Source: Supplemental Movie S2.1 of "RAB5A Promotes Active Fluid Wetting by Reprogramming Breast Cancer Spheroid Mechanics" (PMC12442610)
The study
The authors place spheroids of MCF10.DCIS.com human breast carcinoma cells on matrix-coated surfaces and test how raised levels of the endosomal GTPase RAB5A affect their mechanics, adhesion and behaviour on the substrate.

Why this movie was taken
It belongs to a set comparing spheroids on different matrix coatings (fibronectin, collagen-I, laminin); this one is fibronectin-coated glass. Left: empty-vector control (EV). Right: cells carrying doxycycline-inducible RAB5A, with doxycycline added about 16 h before the experiment. Spheroids were usually made from about 250 cells and left to settle for at least 30 min before imaging. Transmitted light (called brightfield by the authors), no fluorescent marker shown. Printed clock 0 to 1200 min, 121 frames, so about 10 min per frame. Scale bar 100 µm.

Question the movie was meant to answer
How do control and RAB5A-expressing spheroids behave over time on fibronectin, and do they differ?

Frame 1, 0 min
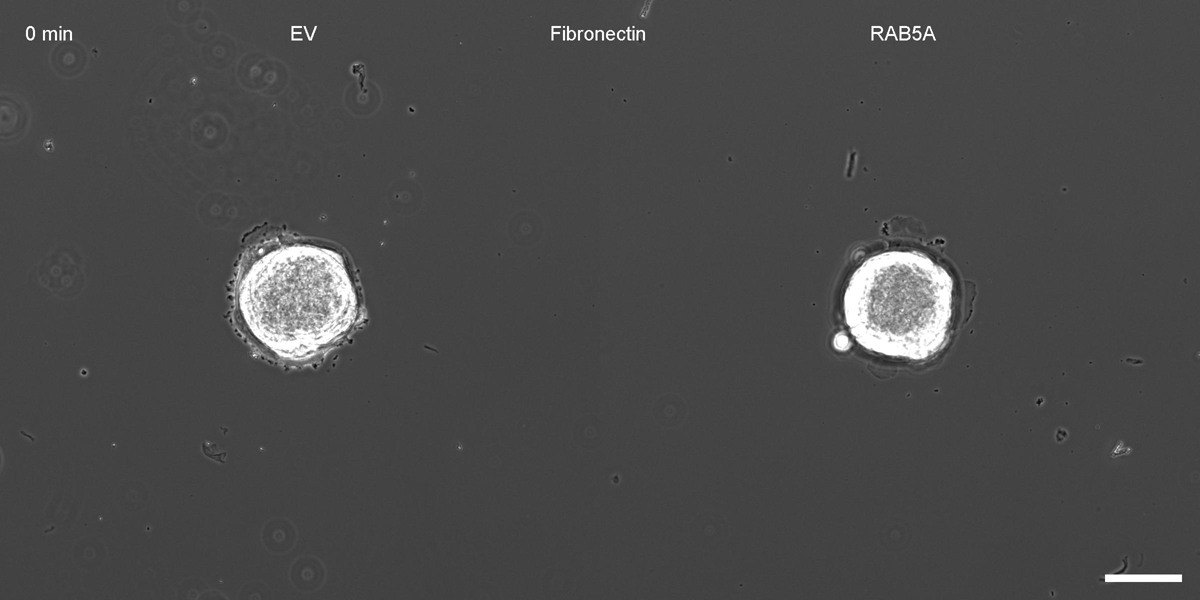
Each spheroid is a ball of a few hundred breast carcinoma cells, held together by cadherin junctions and rounded by cortical actomyosin tension. Where it touches the fibronectin-coated glass, integrins (typically α5β1 and αv types) can bind the matrix, and Rac- and Arp2/3-driven actin pushes out flat lamellipodia. Whether the aggregate stays round, spreads as a sheet or moves depends on the balance between cell-cell cohesion and tension on one side and adhesion and traction on the other. RAB5A controls entry into early endosomes, through which integrins, growth-factor receptors and cadherins pass. In other epithelial monolayers, raising it promotes collective, fluid-like motion, so the test here is whether it shifts that balance in a three-dimensional aggregate.

Both spheroids are now compact, about 150 µm across, and thick enough to refract strongly at their rounded flanks. Adhesion has already begun during the settling period: the control has a narrow, ruffled fringe around much of its base, while the RAB5A spheroid extends a few separate, very thin lamellae. One round cell clings to the RAB5A spheroid's edge, perhaps loosely attached, dividing or dying. With one spheroid each, this early difference may reflect landing time or contact area rather than RAB5A.

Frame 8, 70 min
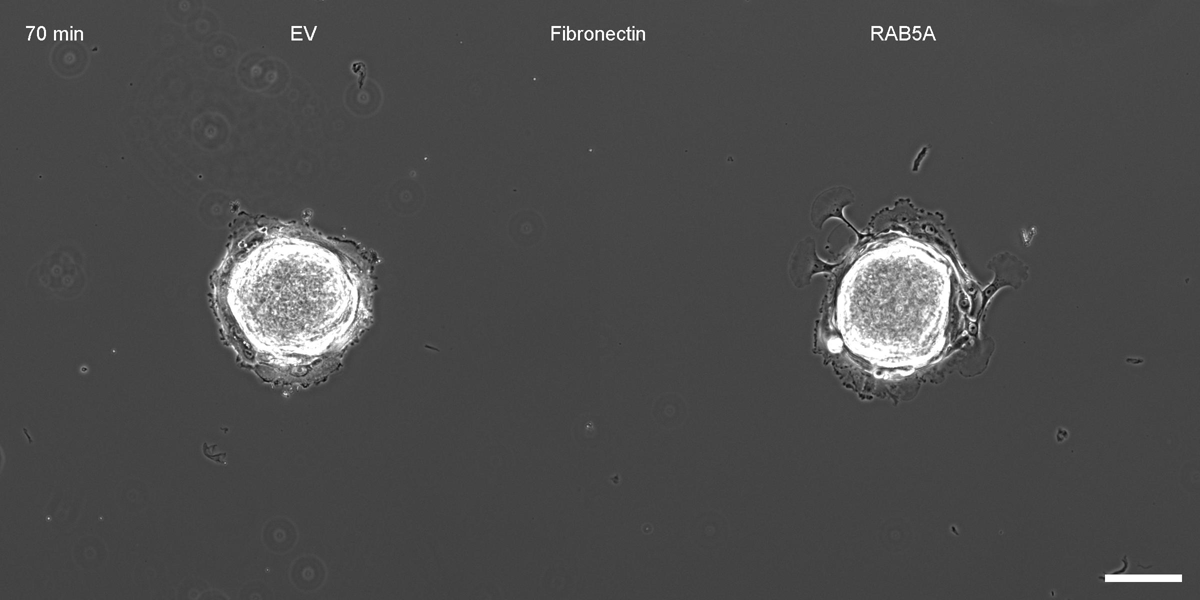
Cells at the base of both spheroids are now crawling onto the fibronectin, but in different patterns. Control cells advance as a continuous, ruffled collar that widens by roughly 20 µm, so neighbours seem to stay joined while they spread. Around the RAB5A spheroid, individual cells send out broad, thin fans, some reaching tens of µm, probably by Arp2/3-driven actin growth on new integrin adhesions. From about 20 min, cell bodies with visible nuclei emerge behind them. Several are drawn into narrow, concave-sided stalks, as expected when a lamella pulls outward while junctions and actomyosin hold the rear. Not every fan lasts: one on the lower side narrows and is then absorbed into a wider ruffled front.

The RAB5A spheroid's refractile rim has thinned, suggesting its flanks are becoming less steep as basal cells leave. Faster integrin recycling or looser junctions could explain the fans, but neither is visible here. The attached round cell remains rounded after 70 min, making normal division less likely.

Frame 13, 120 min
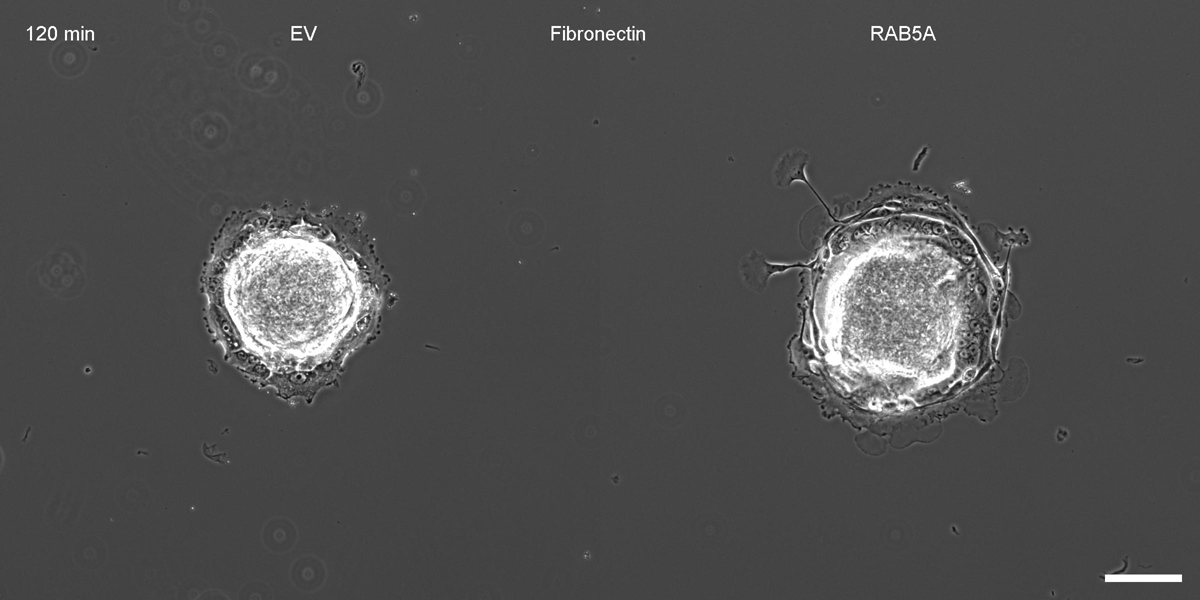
The RAB5A spheroid is now spreading as a whole aggregate. Its bright central mass widens from about 150 to 190 µm, and from 90 min a band of flattened, nucleated cells appears between that mass and the lamellae. Cells from the flanks are probably settling onto fibronectin as adhesion and traction overcome cohesion and tension. The base is clearly wider, though the loss of height is only inferred. Cells along the margin are drawn into long arcs around it, as expected if the growing perimeter stretches them or a shared actomyosin cable aligns them; actin is not visible.

Two scouts crawl farther out on lengthening stalks without detaching, while another's fan shrinks to a small ruffled tip. This tethering beside a joined front weakens the idea of widespread junction loss.

The control collar widens only slightly around a nearly unchanged core, so its bulk still resists spreading. The RAB5A spheroid's lead fits faster adhesion turnover or a more fluid interior, but earlier attachment remains possible.

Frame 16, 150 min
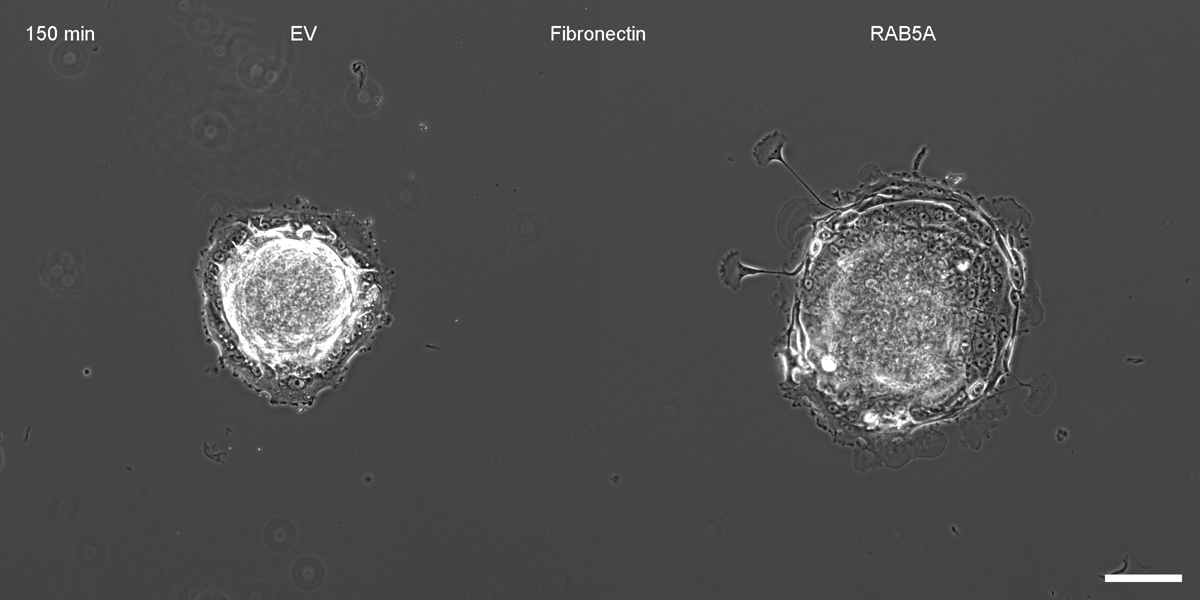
The RAB5A aggregate is flattening from a dome towards a low, multicellular sheet. The ring of elongated marginal cells widens steadily from about 240 to 280 µm, while the strongly refractile flanks almost vanish, most sharply between 130 and 140 min. Individual nuclei become visible far into the former core. This strengthens the earlier inference of height loss, although height is still not measured. Cells probably slide past one another and settle into the basal layer as edge traction outweighs aggregate tension, which would require a fairly fluid interior.

The elongated marginal cells move outward together, so if they share an actomyosin cable, it yields or lengthens rather than blocking expansion. Two scouts advance about 35 µm on stretched stalks, still tethered; the advancing margin overtakes the one with the small ruffled tip, and another fan pulls out on a fine new stalk. The round cell that has clung to this spheroid since the start now lies inside the margin: the base has spread past it while it stayed rounded, so it is probably perched on top rather than part of the sheet.

The control's collar barely widens, and its core remains steep and refractile, so the difference between the two spheroids is growing.

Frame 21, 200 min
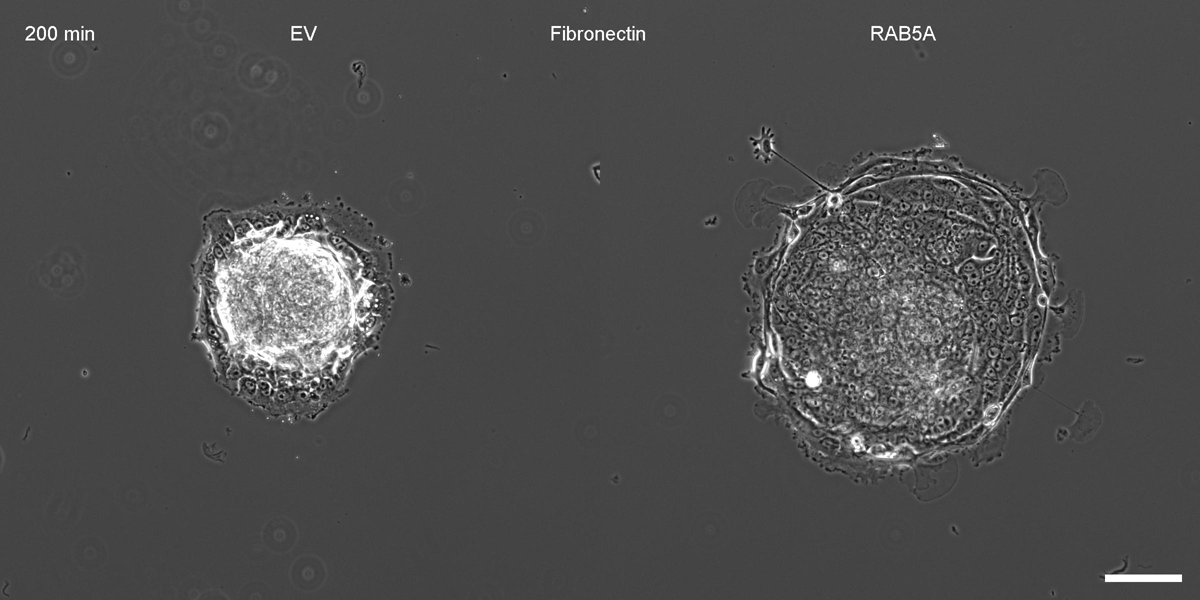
The RAB5A aggregate is now mostly a thin sheet that keeps expanding. Its marginal ring widens steadily from about 280 to 360 µm, and nuclei are visible almost everywhere except in a hazy, probably multilayered patch off-centre. The interior moves as well as the rim: cells near the centre drift outward at about 0.2 µm/min, while those beyond roughly 130 µm from it move at about 0.7 µm/min, close to the speed of the edge. The whole tissue therefore flows, consistent with cells intercalating into the basal layer rather than only rim cells crawling. The perched round cell is carried along, about 25–30 µm outward.

The leading protrusions are not pulling the sheet in a lasting way. One scout's fan narrows from 170 min, then retracts as the front overtakes it. Another stalls and its fan shrinks to a spiky tip, with a rounded cell body at its stalk's base. A third advances roughly 60–70 µm on a barely visible tether.

The control spreads slowly, too: nucleated cells now line its slightly wider lower collar, while its core stays steep. This favours slow or delayed spreading over complete resistance.

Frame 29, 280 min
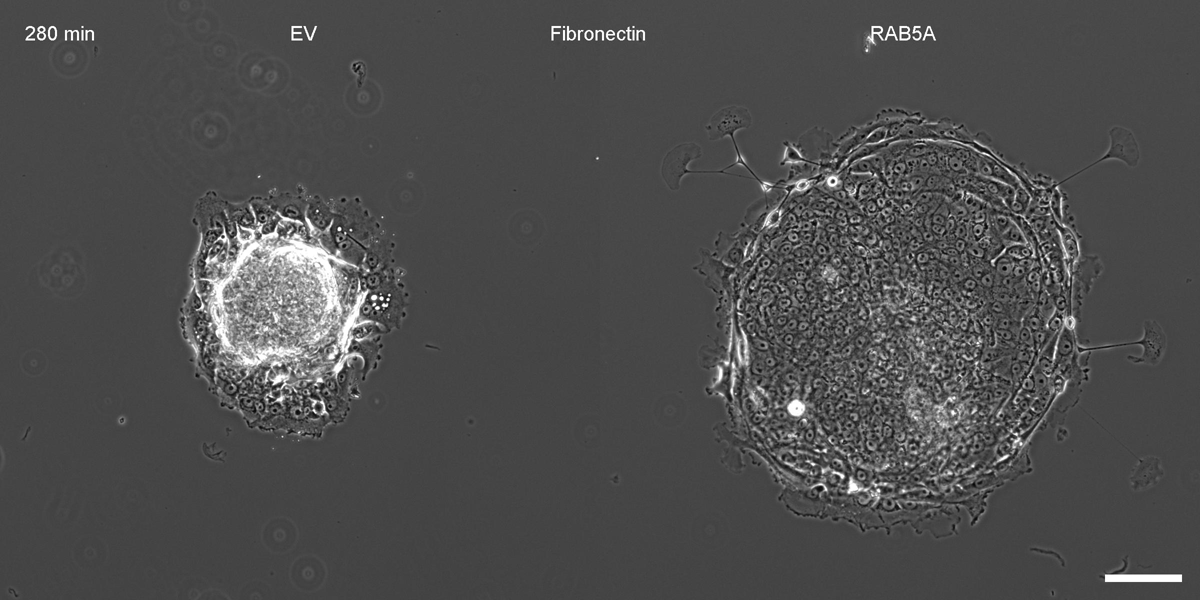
The RAB5A sheet keeps flattening as its spare cells join the basal layer. Its marginal ring widens from about 360 to 450 µm; the diameter grows more slowly than before, but the area gained per minute changes little, consistent with a steady supply of cells from upper layers. The hazy multilayered patch shrinks and breaks up, nuclei appear throughout, and several refractile bodies at the lower rim dim, probably as cells flatten. The perched round cell is carried outward by another 40 µm.

Scouts turn over without leading the front. The spiky one retracts 35–40 µm, while new fans pull out on stalks from other rim sites. One cell carries two diverging fans by 270 min, suggesting competing Rac-active fronts. The barely tethered one advances about 100 µm and may be a nearly separated fragment.

The control's steep granular dome draws in from about 180 to 160 µm, but the refractile zone including its shoulders does not shrink, staying just over 200 µm. Its collar widens by about 30 µm and gains nucleated cells. The dome's flanks are therefore probably sloping outward and passing cells to the base, so the control's spreading resembles RAB5A's but remains far slower.

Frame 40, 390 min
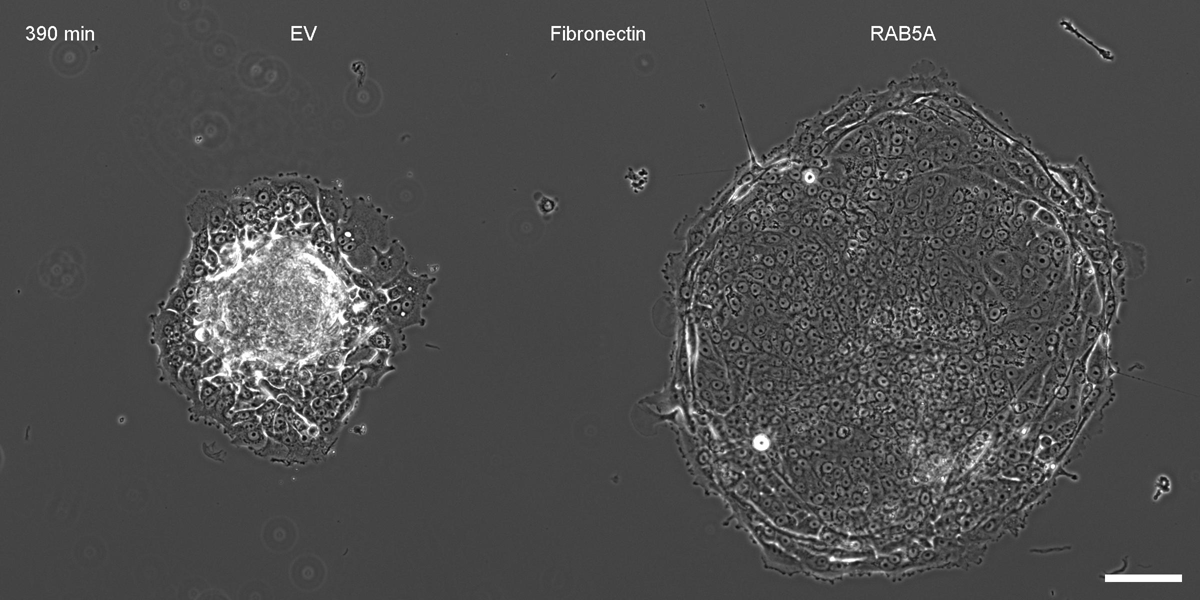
The RAB5A aggregate is still turning stored cells into sheet area: its marginal ring widens from about 450 to 570 µm, with area gained per minute still similar. Interior cells show where that area opens. Their outward speed climbs from about 0.1 µm/min near the centre to 0.5 µm/min some 130–180 µm out, then stays level to the edge. Most stretching therefore happens in the inner half, where the hazy multilayered remnant sits off-centre, and the outer sheet is carried outward more or less as a band. Stored cells are probably intercalating into the basal layer centrally, with some flattening, rather than the sheet growing only at the rim.

Some scouts now lose their tethers. One fan, after growing a second end, separates and stretches into a bar, as if rival lamellipodia pull against each other. Another shrinks to a spiky body, and the nearly separated fragment also shrinks and almost stops. Two more move out of view still trailing long threads. Without clear nuclei, the separated pieces are probably cytoplasmic fragments rather than escaping cells, so the cohesive sheet stays intact.

The control's base widens from about 300 to 365 µm. Its sharp core rim breaks into a branched network bordering nucleated cells, so its flanks are loosening, but the thick core remains.

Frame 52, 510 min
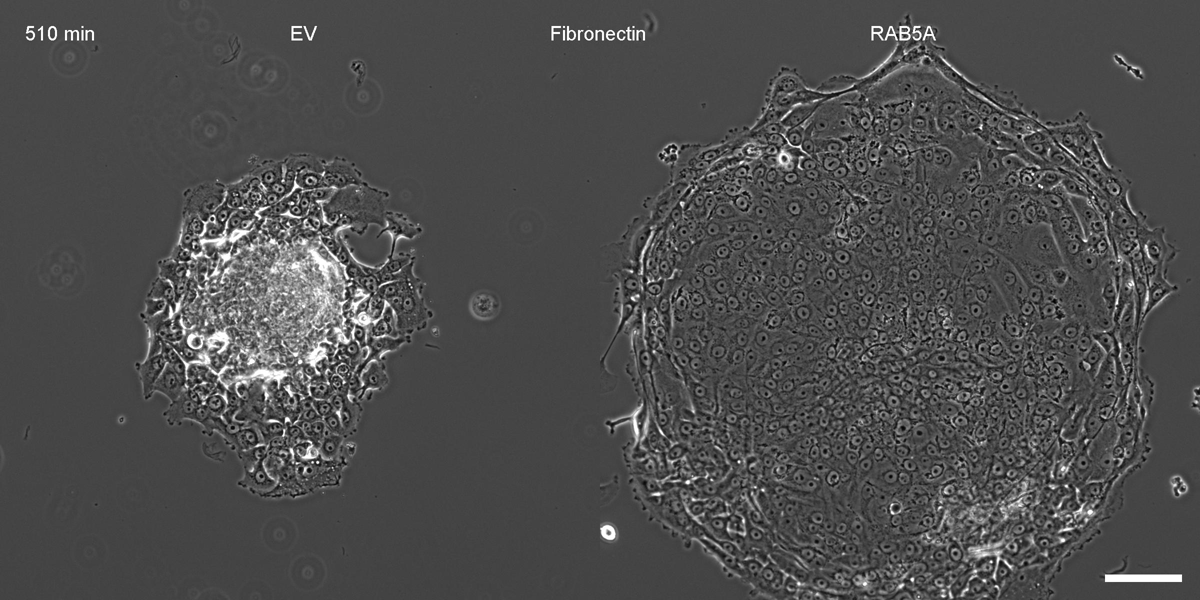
The RAB5A aggregate keeps expanding as a cohesive sheet, widening from about 570 to 660 µm, though its lower edge has left the field. Nuclei sit farther apart, suggesting that cell flattening increasingly supplies area; only a small off-centre multilayered patch remains. Elongated marginal cells now form concave arcs meeting at forward corners, consistent with a tense rim pulled outward at strongly adhering points.

The perched round cell drifts with the sheet until 490 min, slides across its surface by 500 and lies outside the sheet by 510. Its release confirms that it was riding on top, only loosely attached. The two-ended fragment stretches to a thin bridge and splits by 420 min into two small rounded pieces, fitting a tug-of-war between opposed ends.

The control base lengthens to about 440 µm, mainly through its lower lobe. From 450 min, a gap enlarges in its upper outer collar, bordered by smooth, concave cell edges, suggesting that tension there exceeds local cohesion. Its core stays thick.

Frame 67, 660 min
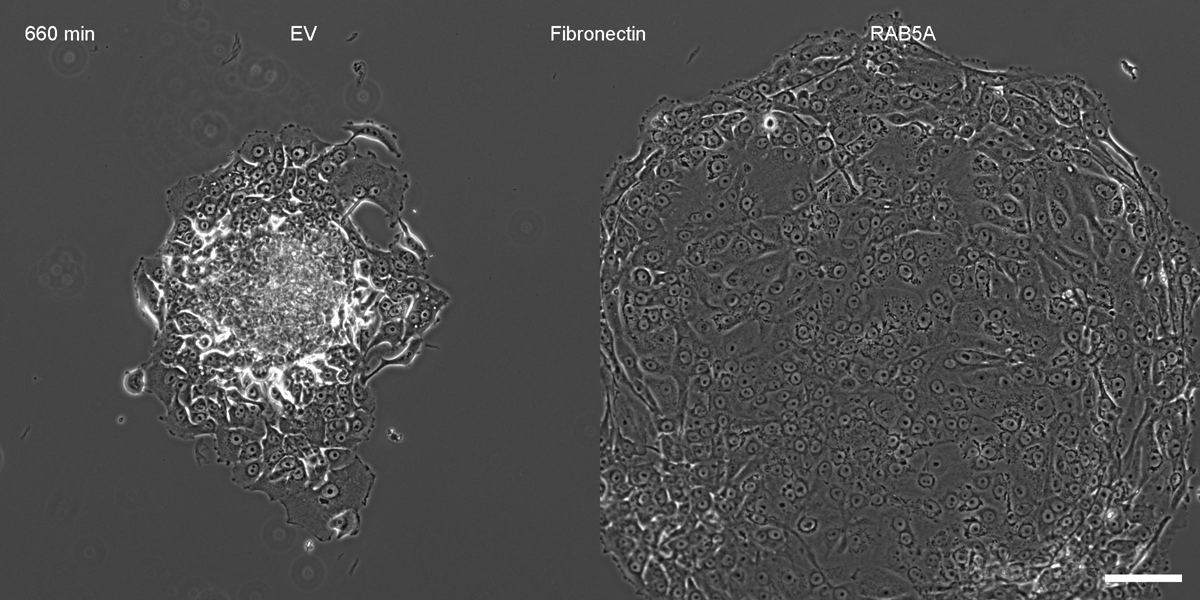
The control aggregate keeps spreading at an almost unchanged pace as its core releases more cells into the base. The base lengthens from about 440 to 535 µm and widens from about 390 to 415 µm, while area gained per minute stays near its earlier value. From 540 min, the core's sharp lower rim breaks into bright strands with cells between them, though a thick centre remains. The lower lobe leads: its front folds into a curved arc around 580 min, then one large cell flattens into a broad lamella still joined to the lobe. At the left flank a cell rounds at 590 min and becomes a pair by 630, so division occurs in the collar. The collar gap does not run away; a cell beside it stretches, pulls short and spans it again by 660 min, suggesting that tension and adhesion repeatedly trade places there.

The RAB5A sheet outgrows its field, exceeding roughly 770 µm, so its full area can no longer be measured. Along its upper edge, nucleated cells fill the concave arcs, suggesting the rim's tension yields to crawling. Interior nuclei spread farther apart, but crowded, refractile cells near both lower flanks show that thinning is uneven. The two spheroids still appear to differ more in pace than in kind.

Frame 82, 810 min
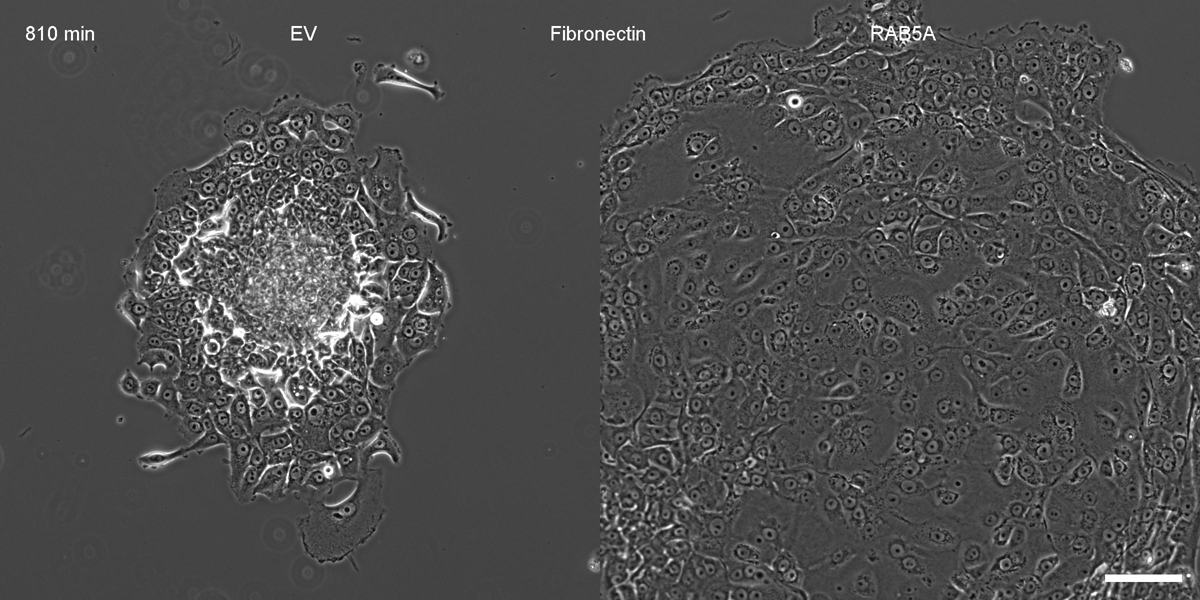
The control aggregate keeps feeding cells from its core into a flat base. The granular core narrows from about 190 to 165 µm as the nucleated sheet around it broadens on most sides. This collar remodels as it spreads: the upper gap opens outward around 680 min and is largely filled by 740. Another gap appears at the lower-left margin around 760 min; by 810 its outer strand has given way to an elongated cell on a stalk, probably after that edge snapped under tension. One spindle-shaped cell leaves the upper rim altogether, so the control's edge loses cohesion locally. A cell at the left margin rounds at 680 min and becomes two re-spreading cells, indicating another division, but core emptying probably supplies most of the area.

The RAB5A sheet's upper front advances roughly 25–70 µm, least at the upper left, and interior cells still drift outward, at 0.1–0.3 µm/min. They grow sparser while the lower crowded patches thin or drift outward. A denser cellular band persists along the upper rim, so dilation is uneven, with the interior stretched most.

